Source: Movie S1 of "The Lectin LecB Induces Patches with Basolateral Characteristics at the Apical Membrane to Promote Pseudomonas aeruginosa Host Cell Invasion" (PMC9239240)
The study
The authors ask how LecB, a tetrameric fucose-binding lectin of the bacterium Pseudomonas aeruginosa, affects epithelial cells when it meets their apical surface. They use purified LecB, LecB-coated beads and live bacteria on cultured cells.

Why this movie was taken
Beads about the size of a bacterium (1 µm diameter) were coated with LecB to model the geometry of infection, and applied to the apical side of living polarized MDCK (dog kidney epithelial) cells grown on cover glass. Red is the fluorescent beads, here a cluster. Green is PH-Akt-GFP, stably expressed, which reports where the lipid PIP3 is; in unstimulated cells it lies mainly at the basolateral plasma membrane. The related figure shows apicobasal (side-view) cross sections taken from confocal stacks, and this single-panel movie appears to be the same kind of view, with the apical side apparently up. Frames are 10 min apart, 11 frames. No clock or scale bar is printed; time since bead addition is not given.

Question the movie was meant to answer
How do the position of the beads relative to the cells and the PH-Akt-GFP signal near them behave over time?

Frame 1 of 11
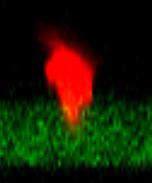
The MDCK monolayer, seen from the side, is holding a cluster of LecB-coated beads at its apical surface, and the contact has already begun. In polarized epithelia, PI3-kinase makes PIP3 mainly at the basolateral membrane while the apical membrane stays PIP3-poor, a difference that helps define the two domains. PH-Akt-GFP binds PIP3, so local enrichment reports its accumulation, though unbound probe also fills the cytoplasm. LecB has four fucose-binding sites, so a coated bead can crosslink many apical glycans at once; the experiment asks whether this alone lets a bacterium-sized particle alter apical lipid identity and enter the cell.

Most of the cluster still stands above the layer, but its narrow lower end reaches into the upper part of the cells. The beads are probably seated in an apical indentation or starting to be wrapped by membrane, although axial blur of such bright beads could exaggerate the depth. The reporter is diffuse and grainy, somewhat stronger toward the base, without crisp lateral membranes. Some reporter signal overlaps the cluster's tip and lower flanks; this may be early PIP3 at the contact, but cytoplasm or folded membrane in the same volume would look similar, and no pre-bead frame exists for comparison.

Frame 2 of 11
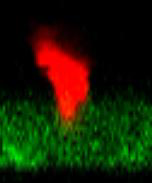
Over these 10 minutes the cells keep hold of the cluster's lower end but do not draw it visibly deeper. The tip stays in the upper third of the layer, yet slides sideways by about a third of its own width, while the exposed top leans over more than twice as far and rearranges. The lowest beads are probably held by many LecB-glycan bonds and some membrane wrapping, but they are not a fixed anchor: bonds may break and re-form as beads roll along the apical membrane, and beads higher up are held mainly by one another. Cell-driven pulling on the foot could tilt the cluster, but so could passive settling or a small shift of the optical section.

PIP3 shows no build-up at the contact. Reporter overlapping the foot is no brighter than neighbouring cytoplasm, and the brighter flecks seen there before have faded. The strongest PH-Akt-GFP patch is basal and away from the beads, in keeping with the normal basolateral PIP3 pool, although a single grainy patch may be noise.

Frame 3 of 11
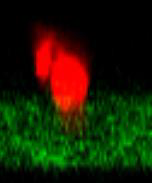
The cells still hold the cluster at their apical surface, but its beads are rearranging rather than being drawn steadily inward. The main group compacts into a rounded mass, and a smaller group beside it now looks almost separate, still above the layer. The bright tip sits shallower than before, reaching about a fifth rather than a third of the way into the layer, with only faint bead signal below it, which could be axial blur or a bead leaving this optical plane. LecB-glycan bonds may be breaking and re-forming as beads roll or settle, perhaps helped by movements of the apical membrane and its actin.

PIP3 still shows no clear rim around the contact. PH-Akt-GFP remains patchy where it overlaps the lower flanks, no stronger than in nearby cytoplasm. Its brightest stretch is again basal, now closer to beneath the beads, but the earlier basal patch has faded, so this is probably fluctuation of the basal pool or of the signal rather than a response to the beads.

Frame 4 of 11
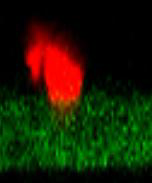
The cells still have not drawn the cluster in. The main group now rests on a broad, blunt base just inside the apical surface instead of a deeper tip. Because the basal edge of the layer stays level, this second shallower step is probably a real shift relative to the cells, though beads rolling out of the optical plane would look the same. A wider base could let more LecB meet apical glycans, so adhesion may be spreading sideways before any uptake. The apical cortex, with its actin, may also be resisting indentation or pushing back. The smaller group remains beside the main one, above the layer and without clear cell contact.

PH-Akt-GFP overlaps the blunt base as a weak, uneven band, with a few flecks higher in the mass. This is where contact-induced PIP3 would appear, but the band is no brighter than nearby cytoplasm and mixes with bead blur. The basal patch has broken into scattered streaks, supporting fluctuation.

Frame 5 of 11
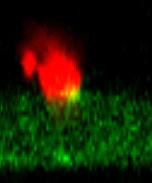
The cells now show their first strong local reporter response to the beads: PH-Akt-GFP has gathered at one lower flank of the cluster, level with the apical surface. The patch far outshines nearby cytoplasm, spreads inward along the base as weaker spots and extends just past the bead edge. Bead bleed-through is unlikely, because it should follow the whole mass. PIP3 is probably accumulating where LecB crosslinks apical glycans and PI3-kinase becomes active, giving a small apical patch a basolateral-type lipid. A folded or ruffled membrane packing more reporter into the same volume could contribute, and one frame cannot show that the patch lasts.

The response is one-sided, perhaps because adhesion is tightest there, and it comes without deeper entry: the blunt base stays just inside the apical surface. PIP3 therefore seems to rise before any uptake, and could recruit actin regulators for wrapping. A basal patch has also brightened beneath the beads, but similar patches came and went earlier.

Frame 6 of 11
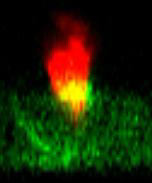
The cells have turned the small one-sided response into a broad PIP3-rich contact. PH-Akt-GFP now overlaps most of the cluster's lower end as an intense continuous zone, so the frame 5 patch was an early stage of a lasting response rather than a passing fluctuation. Spread within 10 minutes after four quiet frames suggests self-reinforcing PI3-kinase signalling, perhaps as more LecB engages apical glycans.

Reporter also climbs one outer flank, beyond the beads and slightly above the neighbouring apical surface. The cell is probably pushing actin-driven membrane up around the beads, as in a phagocytic cup; folded membrane there could add to the brightness. The bulk of the cluster is still outside, although a thin bead streak reaches lower, which may be a bead entering or axial blur. The smaller group is no longer separate, having joined the mass or left the plane. An oblique reporter band toward the base may be a lateral membrane coming into view.

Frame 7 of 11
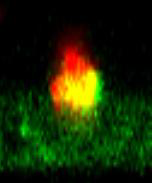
The cell is now wrapping the beads from below and from one side. PH-Akt-GFP has spread from the cluster's lower end over about its lower two-thirds, and more than half of this reporter-rich zone stands above the neighbouring apical surface, with a bright rim outside the beads on one flank. This strengthens the phagocytic-cup reading: PIP3 probably drives actin assembly that pushes membrane up while fresh LecB-glycan contacts extend the signal. P. aeruginosa bound to the apical side of polarized epithelia likewise induces protrusions rich in PIP3 and actin (PMC4761886). The outer edge of the opposite flank stays reporter-poor, so wrapping is uneven, and stacked membrane folds may add brightness.

The cluster's top and shoulders drop, while its broad base moves hardly any deeper and the layer's basal edge holds level. The upward membrane advance is therefore clearer than any inward pull, and beads leaving the plane could also shorten the cluster. The thin deep bead streak has faded, so it was probably blur or a transient bead rather than lasting entry. The oblique reporter band has dimmed to two patches, but they lie along the same line, so a lateral or basal cell border remains possible.

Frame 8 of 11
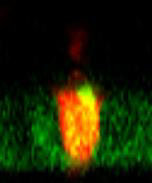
The cell layer has taken in nearly the whole cluster within one 10-minute interval, after about 60 minutes of filming with little net entry. The cluster drops by more than half the layer's height and now runs from the apical surface almost to the base, while the layer's edges hold nearly level, so the beads moved relative to the cells. Entry following the PIP3 rise fits a phagocytosis-like process in which PIP3-driven actin wraps the beads and motors or contraction pull them in. Slipping between cells remains possible because no lateral membranes are resolved, although soluble apical LecB leaves MDCK tight junctions intact for hours (PMC7064779). Faint bead signal above may be stragglers; the trace below the base is probably axial blur.

The PIP3 signal has gone in with the beads. PH-Akt-GFP now follows the cluster through most of its depth at about twice the cytoplasmic level or more, partly as two streaks along its sides, and fades only near the base. Reporter-rich membrane probably lines a deep pocket around or between the beads. A still brighter one-sided cap marks the apical end, perhaps the cup's lip folding over; in neutrophils PH-Akt reporter rises again at the phagosome neck before sealing (PMC12444860). Closure is not shown.

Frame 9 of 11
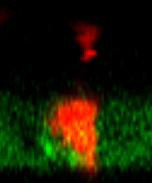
The cells now hold the main cluster within the layer's height and have lost most of the PIP3 signal around it. The cluster's top has sunk to the level of the neighbouring apical surface, and its lower tip reaches the base. The PH-Akt-GFP cap over the apical end has vanished, and the excess reporter around the beads has fallen by roughly 85%, leaving weak flecks mainly in the deeper half. Cytoplasmic reporter beside the beads hardly changes, so bleaching does not explain the loss. It fits a cup that has closed or nearly closed, with PI3-kinase activity ending and phosphatases removing PIP3; PH-Akt reporter also fades from most neutrophil phagosomes after uptake (PMC12444860). The lipid seems tied to wrapping and entry rather than to holding the beads inside, though closure itself is not resolved.

Two reporter patches stand near the base, beside and under one lower flank. They may be residual PIP3 around deep beads. They may equally be basolateral membrane, since reporter patches have lain along an oblique line on this side of the cluster since before entry. The beads above the layer have brightened without touching cells, so they were probably left behind or drifted into the plane.

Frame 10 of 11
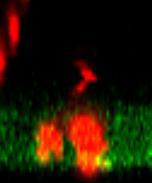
The cells now hold the beads as two groups deep in the layer, both well below the apical surface. A smaller group sits beside the main one with reporter-containing cytoplasm between them. The main cluster's top has sunk further, more than the slight drop of the apical edge, and its tip overlaps the base, where axial blur exaggerates depth. The bead area within the layer has grown by about a quarter and the main group lost far less than the second group contains, so much of the second group probably came into this optical plane from a neighbouring one. Splitting of the engulfed cargo could account for only part of it.

PH-Akt-GFP around the upper beads is now below the level of nearby cytoplasm, as expected if beads exclude cytoplasm and their membranes hold little PIP3, so the fall after uptake has lasted. Bright spots now touch the main cluster's lower flank, on the side opposite the frame 9 patches, with weaker overlap at the smaller group's tip. These may be brief PIP3 bursts on bead-containing membranes, or beads meeting the basolateral pool. The beads above hang closer to the cells without clear contact, and others have entered the view.

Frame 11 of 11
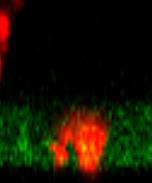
The cells keep beads inside for a second interval after uptake, with the main cluster still reaching from below the apical edge to the base. The smaller group appears smaller and closer, and now connects to the main one through beads higher in the layer, leaving reporter-containing cytoplasm between their lower ends. One irregular, lobed compartment or several packed together would both fit. The bead area in this section has dropped by about a quarter, so a shift of the optical plane probably explains part of the new outline.

PIP3 has not returned as a rim. The bright PH-Akt-GFP spots at the main cluster's lower flank are gone, so they were transient, and reporter over most of the beads is dimmer than nearby cytoplasm apart from weak flecks. Across the movie, PIP3 rose at the apical contact, spread during wrapping, stayed with the beads as they entered and fell within the following 10 minutes. This is consistent with a transient PI3-kinase signal driving uptake, though nothing here tests that cause. The beads just above the cells have left the view, with no visible uptake.

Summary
MDCK cells normally keep PIP3 mainly at their basolateral membrane. LecB on the beads probably crosslinks apical fucosylated glycans and triggers local PI3-kinase signalling, which PH-Akt-GFP reports as PIP3 accumulation. For the first 30 minutes of the movie (frames 1–4), the cells held the cluster at their apical surface without PIP3 enrichment, and its lower end became shallower, from about a third to an eighth of the layer's height. At 40 minutes a bright reporter patch appeared at one lower flank. By 50–60 minutes it had spread over the contact and risen well above the apical surface along one side of the beads, like an uneven phagocytic cup. Between 60 and 70 minutes most of the cluster entered the layer, with reporter still following it through most of its depth and brightest in a cap at its apical end. By 80 minutes roughly 85% of that excess signal was gone, and the beads then stayed deep until the movie ended at 100 minutes, with only brief reporter spots near them. This order fits PIP3-driven actin wrapping followed by PIP3 removal, but actin, kinase activity and cup closure were not visible.

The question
The beads moved from the apical surface to deep within the cell layer, and PH-Akt-GFP near them rose before this entry, stayed high during it and fell afterwards. Frames 1–4 show apical attachment with no clear enrichment, 5–7 show the signal appearing and spreading, 8 shows entry with the signal carried inward and an apical cap, and 9–11 show deep beads with little surrounding signal. The movie answers the question clearly for this one cluster at 10-minute resolution. It only partly supports true uptake, because cell borders and a sealed membrane are not resolved. Passage between cells remains possible, though soluble apical LecB leaves MDCK tight junctions intact (PMC7064779). It does not show that LecB or PIP3 is required, since no uncoated-bead or inhibitor control appears; LecB can also invaginate model membranes that contain no kinase (PMC7064779).

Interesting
First, at least 30 minutes of quiet contact preceded a PIP3 rise that spread within 10–20 minutes. This could mean a threshold of glycan crosslinking followed by self-reinforcing signalling. The delay is clear in this section, its cause uncertain. Cluster size may matter too: in macrophages small particles trigger much less PIP3 than large ones (PMC4634337), so a single 1 µm bead might behave differently. Varying LecB density on single beads and clusters, imaged every 30 seconds, would test this.

Second, PIP3 began on one flank, climbed that side, then entered with the beads while capping their apical end. The cup may advance from one side, perhaps from the tightest adhesion or near a cell junction, and the cap may resemble the rise in PH-Akt reporter seen at the phagosome neck before sealing in neutrophils (PMC12444860). I am moderately sure of the asymmetry, less of the mechanism. Full 3D imaging with actin, membrane and junction markers would test it.

Third, the beads reached the cell base, and transient reporter spots appeared beside their lower ends in frames 9 and 10. Internalized compartments may be transported basally and meet the basolateral PIP3 pool. Confidence is low, given axial blur, shifts of the optical plane, and similar basal or oblique patches before entry. Endosomal and basolateral markers, with an outside-bead stain, could distinguish these.

